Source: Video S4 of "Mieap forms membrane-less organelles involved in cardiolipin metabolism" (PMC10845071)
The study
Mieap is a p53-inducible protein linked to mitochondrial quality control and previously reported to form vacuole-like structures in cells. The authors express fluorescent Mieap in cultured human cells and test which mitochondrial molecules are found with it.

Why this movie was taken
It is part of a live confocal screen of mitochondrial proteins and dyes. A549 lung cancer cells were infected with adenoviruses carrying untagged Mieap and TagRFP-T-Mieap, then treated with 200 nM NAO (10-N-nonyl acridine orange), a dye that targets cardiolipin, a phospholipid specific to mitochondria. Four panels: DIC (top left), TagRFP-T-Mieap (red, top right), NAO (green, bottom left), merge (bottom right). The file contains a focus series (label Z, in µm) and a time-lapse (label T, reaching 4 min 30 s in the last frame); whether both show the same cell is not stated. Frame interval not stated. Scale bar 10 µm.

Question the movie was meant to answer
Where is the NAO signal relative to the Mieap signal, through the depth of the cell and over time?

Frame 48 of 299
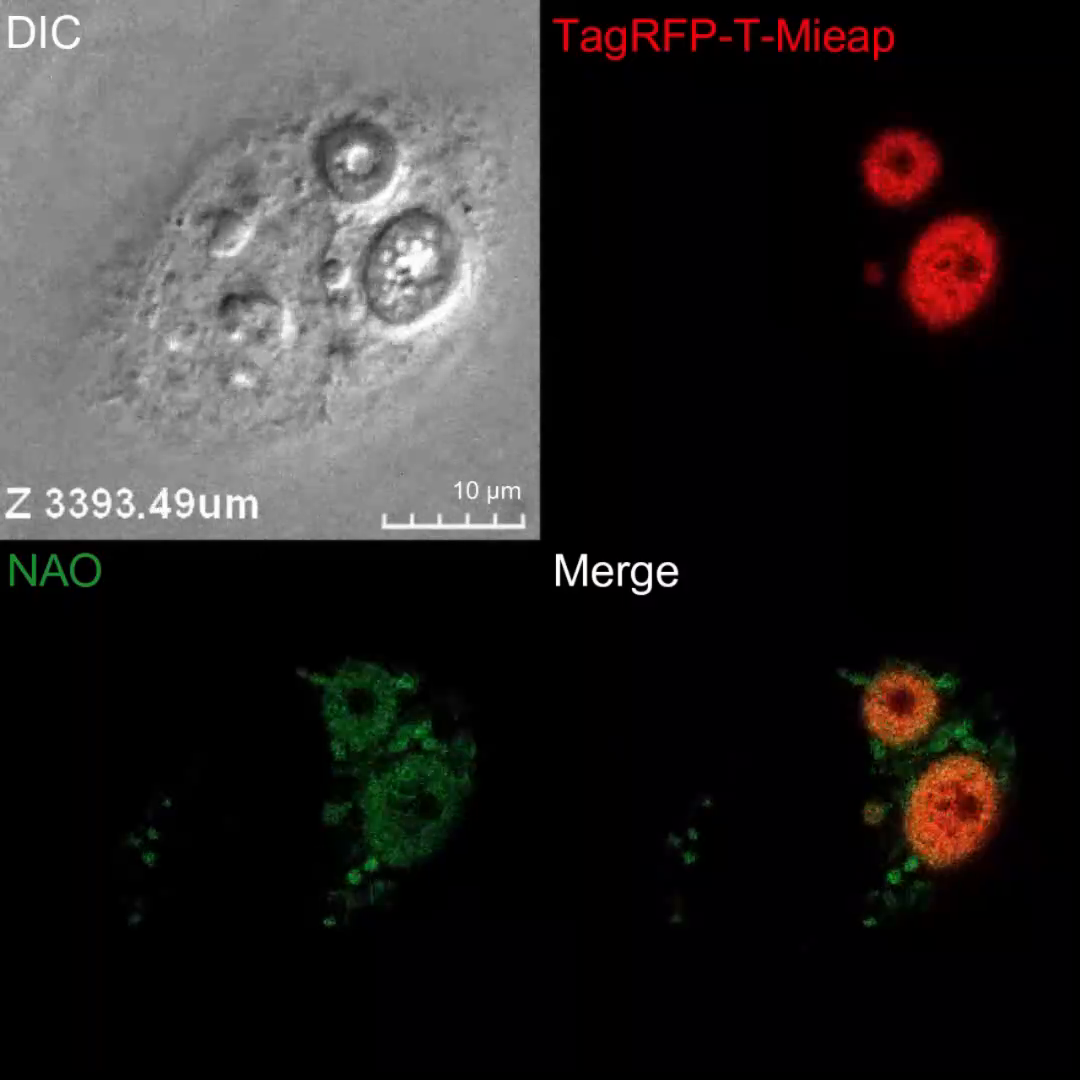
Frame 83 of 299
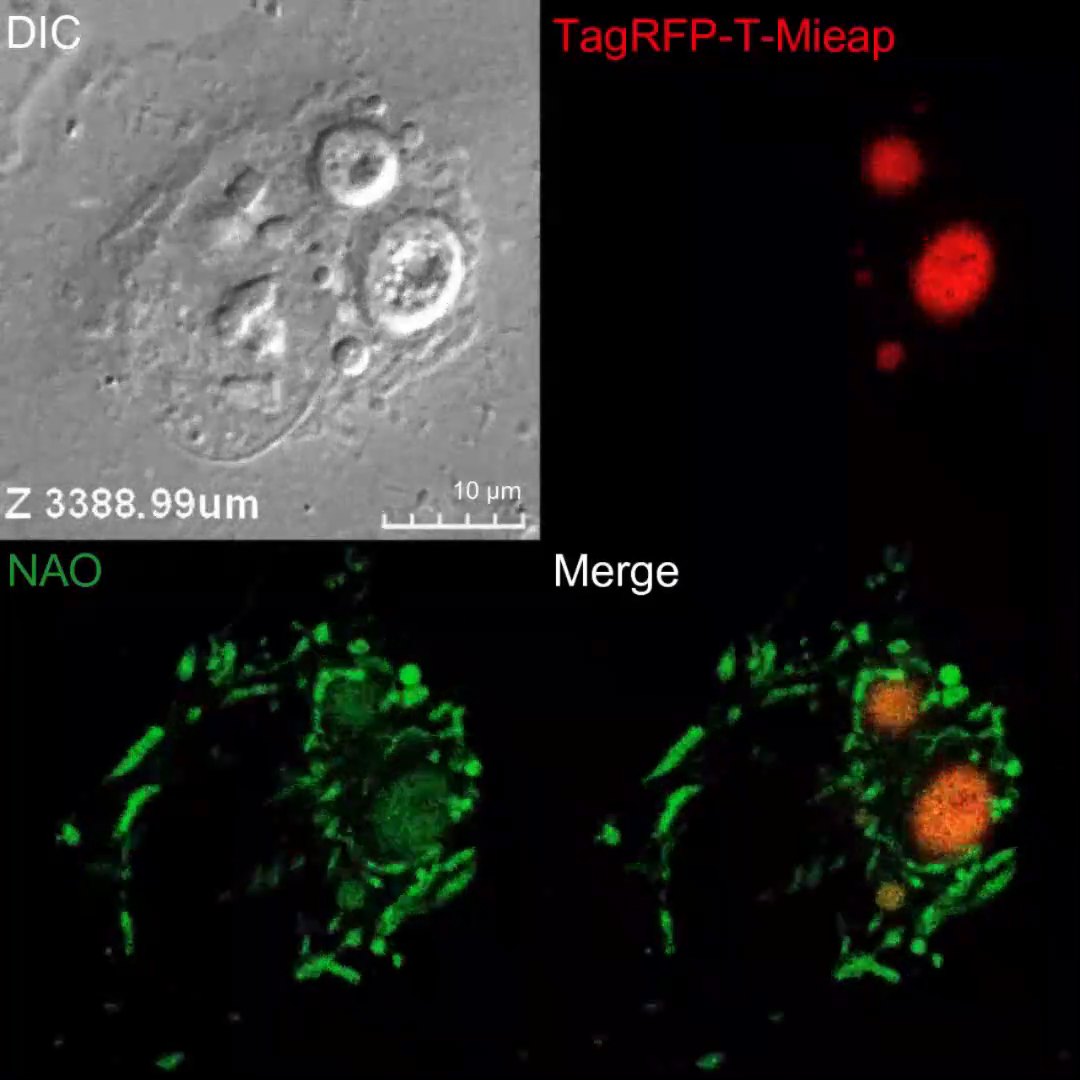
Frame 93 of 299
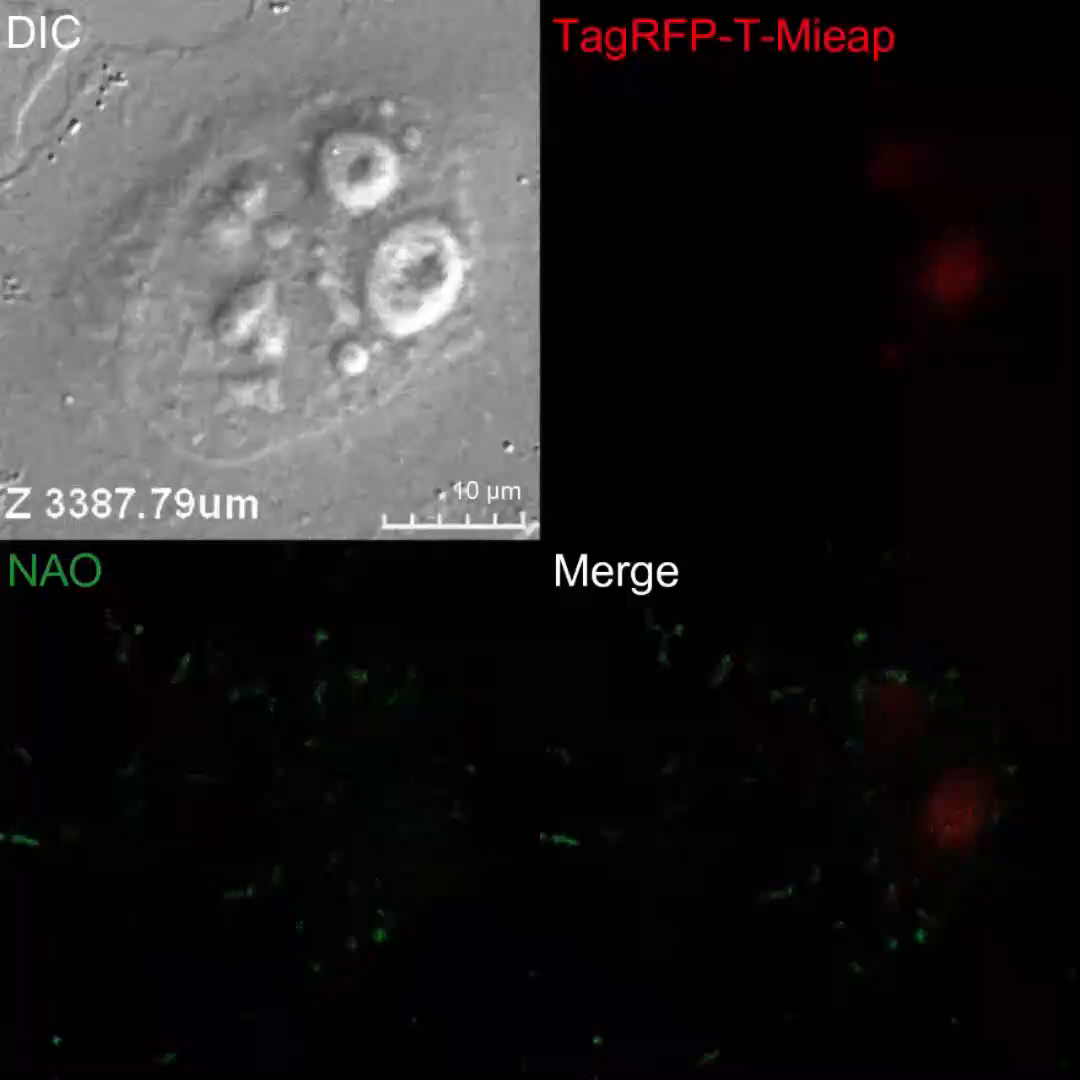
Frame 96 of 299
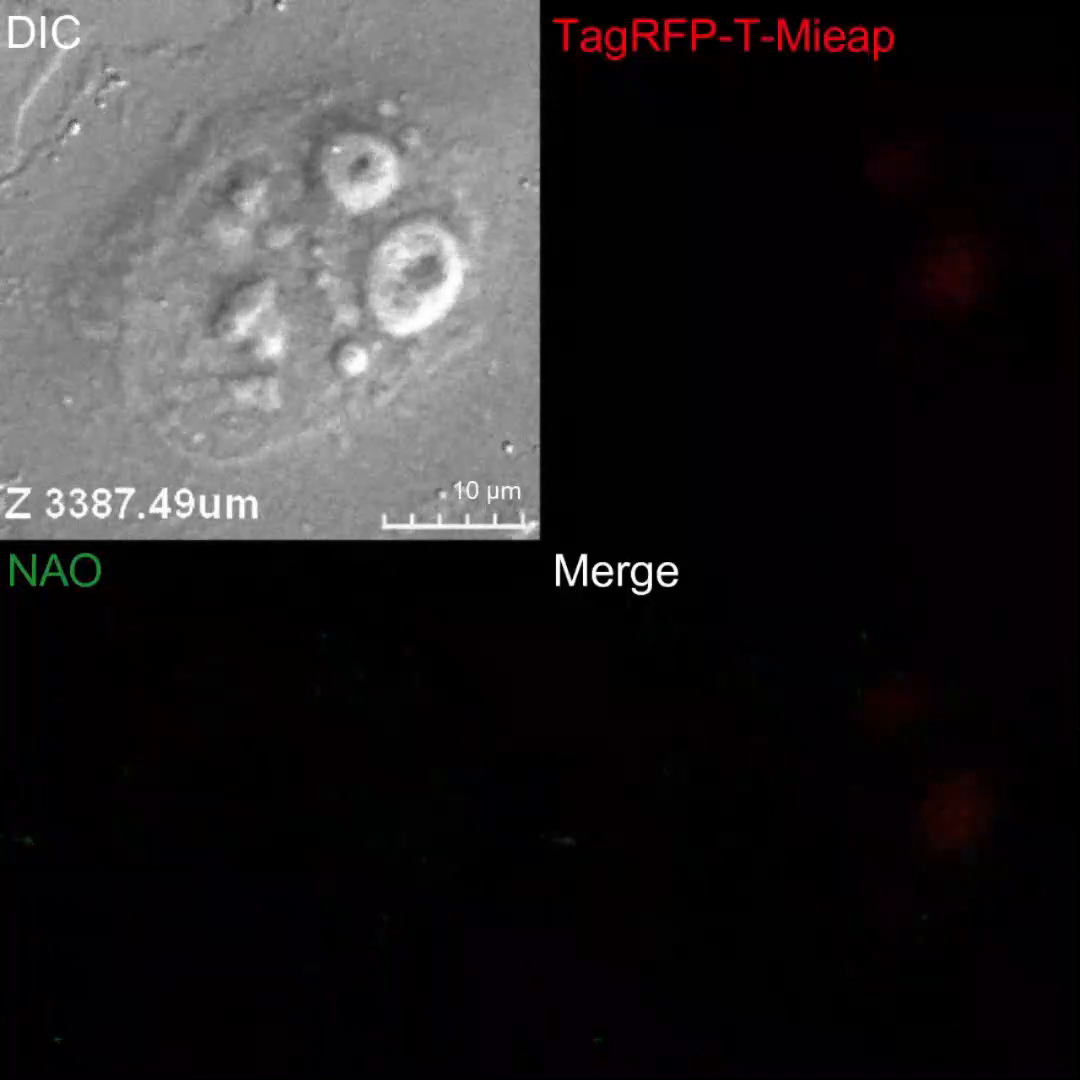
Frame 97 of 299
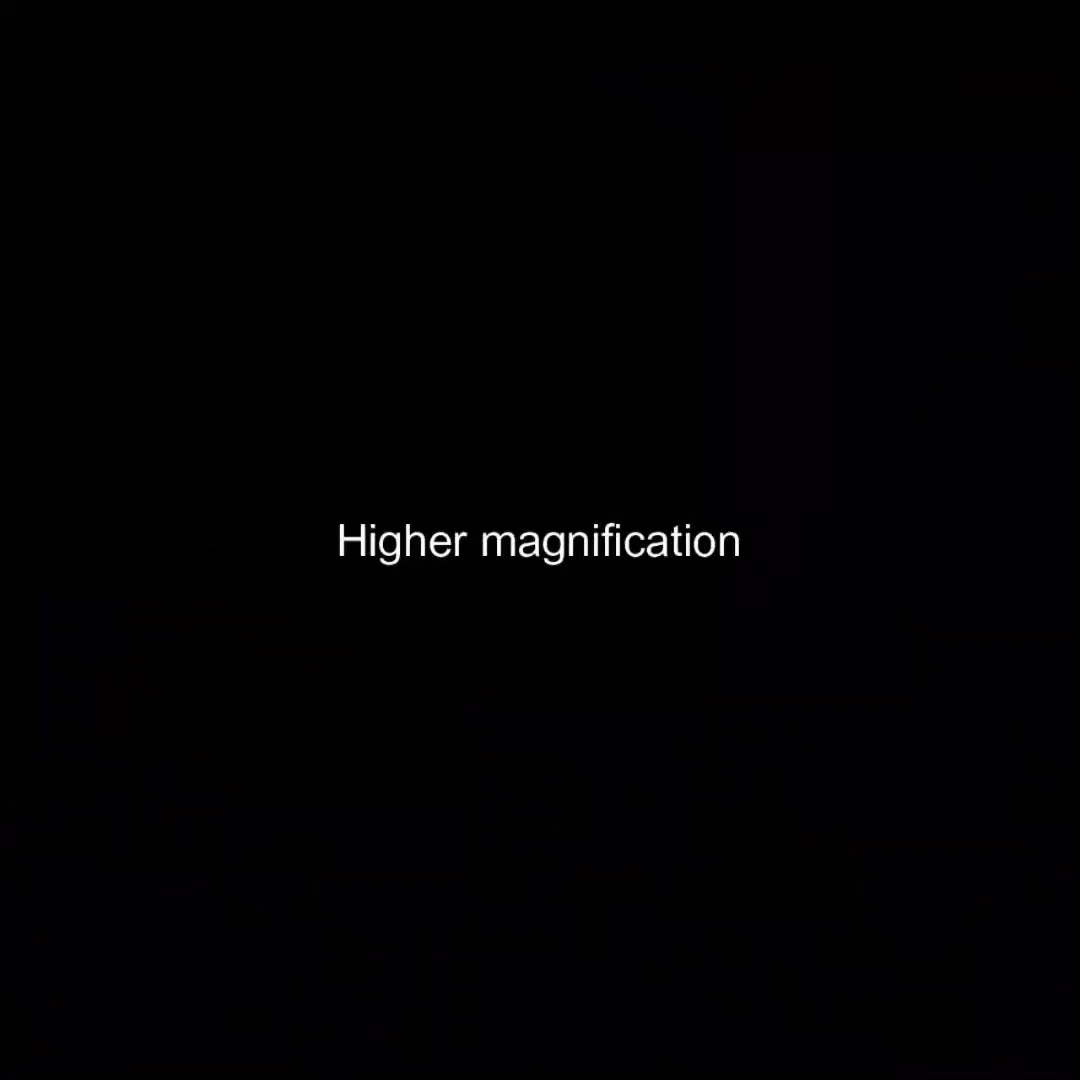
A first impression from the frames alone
A phospholipid-targeting dye fills a micrometre-scale, protein-rich bulk phase instead of tracing resolvable membranes. Seen: NAO follows Mieap through the bodies in every well-focused plane and avoids the same pockets. It forms no resolvable rods, cristae-like lines, bright rim or line around pockets, although adjacent mitochondria are sharp and brighter. Established: cardiolipin normally sits in bilayers, mostly the inner mitochondrial membrane. Inference: the bodies may hold dispersed lipid, tiny vesicles or sub-resolution membrane sheets within a Mieap phase, an unusual state for a mitochondrial phospholipid. NAO bound to another anionic component remains an alternative.

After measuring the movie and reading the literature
Cardiolipin dye fills Mieap droplets, as published
In three large Mieap protein droplets from two recordings, a dye that marks the mitochondrial lipid cardiolipin spreads through the solid part and stays out of the clear pockets, which is the source paper's own result and model.

Mieap, when overexpressed, makes micrometre-sized bodies in A549 cells. The first reader noticed that NAO, a cardiolipin dye, fills the solid part of these bodies rather than outlining membranes, and suggested an unusual bulk lipid state. The tests that would prove cardiolipin (depletion, a second probe, an uncoupler, isolated bodies) cannot be run on the movie, and I found none in the passages read.

The fill itself is real in 3 of 3 large bodies, from two recordings. NAO correlates with Mieap at 0.65-0.80 where pockets are open and is at 0-4% of plateau in the large pockets. It is not red light leaking into green: control bodies show 0-1.2 green units in 14 of 14 frames. The interior is no more line-like than scrambled noise, but I tested one body in two planes, and only lines of about 50% contrast would surely be caught. Fine membranes remain possible.

Several measurements go against the simple description. Correlation drops to 0.2-0.5 in planes with little pocket and is erratic in small bodies. At equal Mieap brightness NAO is 2.5 to 5.5 times higher at the outer edge than beside pockets, in 15 of 15 body-planes, although the difference shrinks at high Mieap. I first took this as a possible shell. A further test weakens that: at constant Mieap, NAO falls inward in one body (about 85 to 52) but barely in the other (70 to 68), and red haze in pockets occurs in bodies without NAO too. Optics and display scaling, perhaps with an inner-membrane coat (Fig S6), are the likelier cause. In the time-lapse NAO rises from 61 to 105, but Mieap and DIC brighten as well, so I draw no biology from it.

The best explanation is dye partitioning into a Mieap phase containing cardiolipin or related acidic lipid. The paper supports it with cardiolipin binding, raised whole-cell cardiolipin, osmium-dark bodies and exclusion of other probes. What NAO binds, and whether the lipid is dispersed, vesicular or layered, is untested; the uniform EM matrix favours dispersed lipid (inference). Unstained d275 bodies help little, since they also lie outside mitochondria.

All this is in the source paper: Fig 3G shows the fill with a line scan, and the Fig 9 model names the Mieap phase a 'lipid phase' with cardiolipin. The vesicle alternative is a known class, and the bodies were already osmium-positive in 2011. The finding is sound but already published.

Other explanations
1. NAO bound to Mieap or another acidic or hydrophobic component instead of cardiolipin (about 25%). For: NAO also binds other membranes through its nonyl chain, and staining is affected by membrane-potential drugs (title of a paper cited in PMC9059120). Against: d275 bodies are unstained, but weakly so, since d275 lacks the hydrophobic C-terminus and lies outside mitochondria.
2. Sub-resolution vesicles or sheets in the phase (about 15%, overlapping the main explanation). For: synapsin condensates hold vesicles; lines of 30% contrast or less would be missed. Against: uniform EM matrix.
3. Engulfed mitochondria filling the bodies (under 3%). For: 2011 report of engulfment. Against: no ridges above noise in 2 of 2 planes; matrix and outer-membrane markers excluded.
4. Bleed-through or neighbour overlap (under 2%): 14 of 14 control frames and empty NAO pockets speak against it.
5. For the NAO/Mieap mismatch: mostly optics and display (favoured). Red pocket floors of 4-20% of plateau occur also in bodies without NAO, and EGFP-Mieap has floors of 10-24%; here red is 11-23% and NAO 0-4% in the large pockets, as red haze plus a cut-off green background would give. An inner-membrane envelope at the edge (shown by TAMM41 and CRLS1, Fig S6) or slow dye entry may add to it. Not separable here.

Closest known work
Nearest: PMC10845071 (opened; source paper): same observation and nearly the same interpretation, a cardiolipin-containing lipid phase within a protein condensate; vesicles or sheets are not discussed in the passages read. Left over: only a limited no-line test and an unexplained NAO/Mieap mismatch.
PMC3022033 (opened): the same bodies in 2011, osmium-positive with clear vesicles, read as vacuoles engulfing mitochondria; no NAO in the passages read.
PMC8315427 (opened; review): condensates holding small lipid vesicles, including synapsin; a known class for the vesicle reading, not mitochondrial.
PMC9059120 (opened): NAO chemistry, cardiolipin preference with binding to other lipids.
PMC12874637 (not opened, abstract only): lipids keep RIM1a/RBP condensates liquid.

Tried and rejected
Bleed-through (rejected, 14 of 14 control frames). Resolvable cristae lines (rejected only at about 50% contrast or more, 1 body, 2 planes). Mieap-channel saturation (0-1% of body pixels in the frames printed). Neighbouring mitochondria as cause of the outer NAO excess (persists in dark sectors). Radial NAO gradient as a general property (1 of 2 bodies; not accepted). Time trend as biology (NAO, Mieap and DIC all brighten). No paper contradicting the result, and no cardiolipin-depletion test of NAO in Mieap bodies, was found in the searches.

